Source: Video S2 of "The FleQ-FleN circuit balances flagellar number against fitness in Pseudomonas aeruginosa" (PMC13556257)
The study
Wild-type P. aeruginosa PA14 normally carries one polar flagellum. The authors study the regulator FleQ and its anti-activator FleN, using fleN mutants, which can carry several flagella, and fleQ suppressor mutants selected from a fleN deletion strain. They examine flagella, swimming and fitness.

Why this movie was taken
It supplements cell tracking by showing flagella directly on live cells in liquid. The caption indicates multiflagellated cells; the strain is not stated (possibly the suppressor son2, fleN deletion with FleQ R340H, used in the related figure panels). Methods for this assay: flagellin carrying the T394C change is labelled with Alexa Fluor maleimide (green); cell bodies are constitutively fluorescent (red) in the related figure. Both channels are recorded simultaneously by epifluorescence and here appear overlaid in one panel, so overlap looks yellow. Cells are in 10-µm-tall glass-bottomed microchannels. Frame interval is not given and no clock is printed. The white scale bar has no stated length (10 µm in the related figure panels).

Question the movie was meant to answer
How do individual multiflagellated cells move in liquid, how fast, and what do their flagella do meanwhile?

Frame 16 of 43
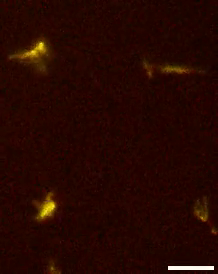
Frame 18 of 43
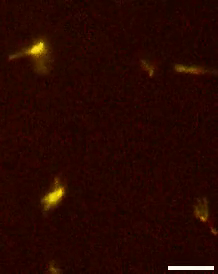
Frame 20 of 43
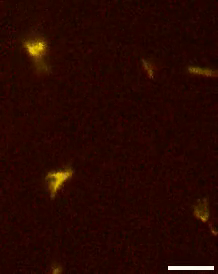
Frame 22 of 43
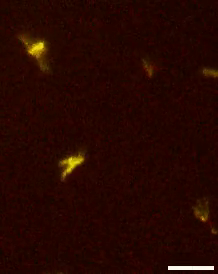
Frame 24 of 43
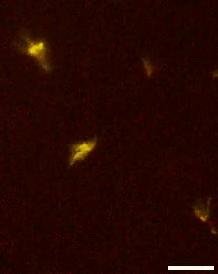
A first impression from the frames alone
The swimmer's shape cadence appears to shift from two frames to three and back to two, and its speed shifts with it. Seen in frames: outlines recur every second frame early (arch at 17, 19, 23, with the closely related closed form at 21; three-armed or compact form at 20, 22, 24). The rhythm then looks three-frame: arch or two-legged form at 23, 26, 29, 33 and wedge at 25, 28, 32, 35. It returns to two frames at 36-42. The notes report only the two-frame episodes and read the middle as irregular. The one slip in the three-frame rhythm falls at frame 30, where the notes describe a near repeat of frame 29. My rough path readings (10 µm bar assumed) give about 2.0 µm per frame for 17-23, 1.6 for 23-29 and 2.7 for 36-41. Slower travel therefore goes with the longer cadence. Established: a force-free swimmer's body counter-rotates against its filaments, and for a fixed shape the roll rate and speed should scale together. Inference: this is a lasting splay that advances about 4-5.5 µm per roll, with motor speed changing over time. Random bundling would not readily give this link. The roll may be aliased, so the absolute rate is uncertain.

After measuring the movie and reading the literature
Splayed-flagella swimmer flips every frame, then loses rhythm
One swimming bacterium with many splayed flagella alternates between mirror-image outlines in two stretches, as if rolling half a turn per video frame, and loses that rhythm in between, but its speed does not follow the rhythm in any fixed way.

A swimming bacterium must turn its body against its rotating flagella, so a lopsided tuft should appear to flip as the cell rolls. I asked whether this one cell's flipping rhythm changes and whether its speed follows.

First, what failed. A three-frame rhythm across frames 23-35 does not survive correction (p 0.34), and rhythm and speed are not linked once overlapping windows are allowed for (p 0.36). Frames 31-35 are a direct counterexample: the cell moves 2.31 µm per frame, faster than in the early two-frame stretch, without the two-frame rhythm. The roll rate itself cannot be measured here.

The flipping is real in both named stretches, 16-24 and 36-42. Outlines aligned to the swimming direction repeat every second frame (correlation 0.95 at lag 2 against 0.75-0.81 at lag 1), more than shuffled frames allow. Each outline resembles the mirror image of its neighbour more than the neighbour itself in 14 of 14 pairs (8 of 8 and 6 of 6), against 7 of 12 in the middle. That is what a three-dimensional form turned by half a revolution looks like in projection. Eight simpler shape measures agree less strongly (p 0.055 and 0.13). The supplement gives 20 frames per second and names the strain ∆fleN, so the apparent roll is near 10 Hz, at the sampling limit.

In the middle some slower, irregular rhythm near 0.29-0.30 cycles per frame remains (p about 0.015). At 29-30 the outline hardly changes, travel slows and the tuft is widest. Frame 30 is not a duplicate.

Centroid speed is 2.08, 1.81 and 2.74 µm per frame early, middle and late. The early-middle drop is not significant; the late rise is by centroid (p 0.004) but marginal by leading tip (p 0.065). Equal cadence at unequal speed argues against a fixed form driven faster. The outline is narrower late by one measure (p 0.03) and not quite by another (p 0.053), while the signal fades, so shape as the cause is only an inference. It agrees with the authors' legend, which already says speed rises as flagella cohere.

Travel per body rotation was measured in Helicobacter suis and attributed to geometry, and loose-tuft swimming is known in P. putida. What is left is a new instance of known mechanics in 1 cell, absent from the 1 other movie. The related main figure could not be opened. Imaging many cells at several hundred frames per second would settle the rate and its link to speed.

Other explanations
1. Fixed splay, motor speed alone varies (first reader). For: 23-29 is the slow part and has the longer rhythm. Against: same cadence early and late at about 30% different speed (tip p=0.065, centroid p=0.004); 31-35 is fast with the longer rhythm. A higher alias in one stretch could rescue it. 0.12.

2. Aliased speed-up: the middle is faster roll (about 14 Hz) with slower travel, about 2.3-2.5 µm per roll. Cannot be excluded at 20 frames/s. 0.2.

3. Random bundling and unbundling in the middle. For: exact three-frame test fails correction, mirror test fails (7 of 12, p=0.28), frames 29-30 have a distinct form (0.81-0.87 to the early set). Against: slow rhythm p about 0.015 and 6 of 12 middle outlines (24, 25, 26, 28, 32, 35) match an early one at 0.95-0.97. 0.3.

4. Duplicated or blended frame at 30. Against: checks. My first noise test appeared to show duplication because the swimmer crossed the test region. 0.02. Uneven frame timing is untested.

5. Rotation of the filaments, not the body, aliased. Motor rates near 200 Hz in P. putida would probably blur, but I found no exposure time in the passages read. 0.1.

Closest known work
NEAREST: PMC6158295 (opened, passages). Helicobacter suis, polar tufts: speed, body rotation rate and travel per body rotation (V/Ω) per run at 100-200 fps; V/Ω the same in two media and attributed to geometry; before wrapping, bundle rotation, body rotation and travel slow to a stop. Same: roll linked to travel, geometry setting V/Ω. Differs: species, wrapped/extended modes, properly sampled. Left as new: only the visible mirror-image flipping of a splayed tuft in one P. aeruginosa ∆fleN cell.

PMC5711944 (opened, passages): P. putida; some cells driven by a loose open tuft; body rotation could not be extracted.

PMC7010408 (opened, passages): MC-1, helical path pitch 5.3 ± 1.3 µm; different propulsion.

PMC13556257 (source, opened): same cell, speed rise and cohering flagella; no cadence.

PMC6356978 (not opened, abstract only): theory, two flagella far apart lower body rotation and raise speed.

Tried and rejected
Duplicate or blended frames: rejected after moving the noise region. Clean three-frame cadence over 23-35: needs frame 30 dropped post hoc. Cadence-speed link: plain Spearman p=0.001 comes from overlapping windows; circular shift gives 0.36. Shape bias of the centroid: tip tracking keeps the order of speeds but loses significance. Spread as cause of speed: not significant. Controls: three stuck objects in SV2 show no lag-2 peak in 16-24; in 36-42 the upper-left one shows none and the lower-right one is irregular (0.22, 0.22, 0.17, 0.29, 0.24), low correlations. SV1: no cadence.

